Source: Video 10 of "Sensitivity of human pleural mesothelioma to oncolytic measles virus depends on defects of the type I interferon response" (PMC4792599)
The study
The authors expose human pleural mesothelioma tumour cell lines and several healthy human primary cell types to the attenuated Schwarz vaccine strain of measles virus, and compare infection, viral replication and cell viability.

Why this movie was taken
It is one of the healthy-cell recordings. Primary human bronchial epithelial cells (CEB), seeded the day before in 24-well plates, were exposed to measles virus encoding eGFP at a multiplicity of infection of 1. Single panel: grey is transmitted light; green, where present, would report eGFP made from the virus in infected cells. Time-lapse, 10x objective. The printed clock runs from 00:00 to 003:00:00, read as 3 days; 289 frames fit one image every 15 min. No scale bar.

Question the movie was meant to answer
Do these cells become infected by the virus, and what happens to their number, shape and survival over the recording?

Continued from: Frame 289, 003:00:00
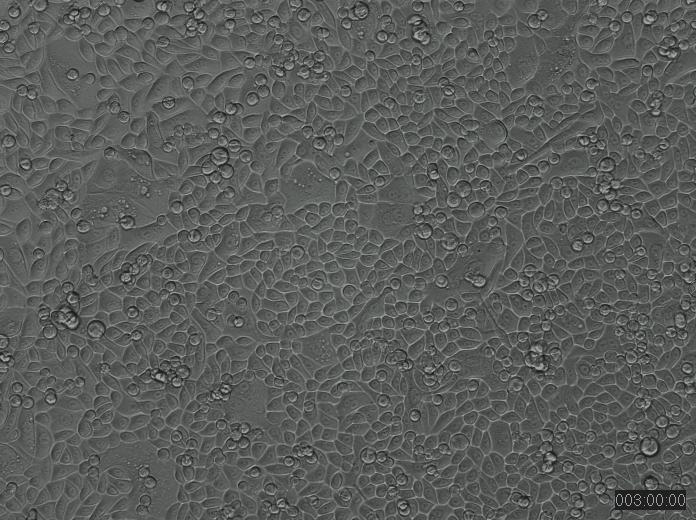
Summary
These cells, most likely bronchial epithelial, behave like motile, basal-type cells rebuilding a sheet after plating. At 00:00 they are thinly spread with nuclei well apart. They divide from the first two hours and crawl past one another: rounding takes about 30 to 60 minutes, separation often shows within one 15-minute frame, and daughters respread within about an hour. By 001:07:30 small polygonal cells form compact patches, probably as local bursts of division, crowding and maturing E-cadherin junctions limit spreading, while broad, flat cells persist between them. The sheet still shears at 001:13:00. From about 002:03:00 little free surface remains, and round cells collect on top, clumping by 003:00:00 above an intact sheet. Some are daughters that did not respread, as after a division at 002:04:15; lost access to matrix probably explains this, and extrusion or death may add others.

Measles virus would need receptor-mediated entry and cytoplasmic transcription to make eGFP. No cell shows eGFP above background and no syncytium is clear, so the visible programme is proliferation and crowding, with scattered cell loss.

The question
The movie answers partly. No cell becomes detectably infected: eGFP is absent from 00:00 to 003:00:00, and the haze at 21:15 ignores cell borders and fades by 21:30. A companion recording in the same format shows isolated glowing cells from about 33 hours, and a susceptible culture in the study glows from about 12 hours, so neither blind detection nor a normal delay is a likely reason. Cell number rises steeply: one central area goes from about 20 cells to more than 100. Shape changes from spread and separate to small and polygonal, with many round cells on top by the end. Most of the layer survives as an intact sheet, but scattered cells degenerate and the round cells' viability is unknown. Without an uninfected control, a viability stain or proof that live virus reached these cells, blocked entry, restricted replication and a subtle toxic effect cannot be separated. Culture conditions could matter: primary small-airway cells resisted wild-type measles virus in serum-free medium but not in 2% serum (PMC3161989), although wild-type virus, unlike the vaccine strain, cannot use CD46. The cell identity is also inferred.

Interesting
1. Round cells accumulate on the sheet from about 002:03:00. One pair was followed from division at 002:04:15 to 002:06:15 without respreading, so failed respreading is real for some; extruded live cells or dying cells may make up the rest. Replating them with a viability dye and caspase reporter, beside uninfected cultures at several densities, would separate crowding, death and virus.

2. Very large cells divide unusually. One stays round for about 75 minutes before making two daughters (001:17:00 to 001:19:00); two others split into three lobes (001:22:15; 002:00:30), and the first of these respreads. Tetraploid cells can divide either way, with clustered or separate spindle poles (PMC11287020). I am fairly confident of the three-way splits, less so of the mechanism. Live histone and tubulin labels, with centrosome staining, would test it.

3. Broad, flat cells persist among small dividing ones, yet at least two enter mitosis (001:17:00; 002:05:45). The first makes two daughters; the second makes two unequal lobes, and afterwards only one broad flat cell is visible. Flatness therefore does not mean permanent cycle exit, and failed cytokinesis may maintain these cells; confidence is good for re-entry, moderate for failure. Lineage tracking with a FUCCI reporter and a membrane label, then p16 and senescence-associated β-galactosidase staining, could distinguish polyploid cycling from senescence.

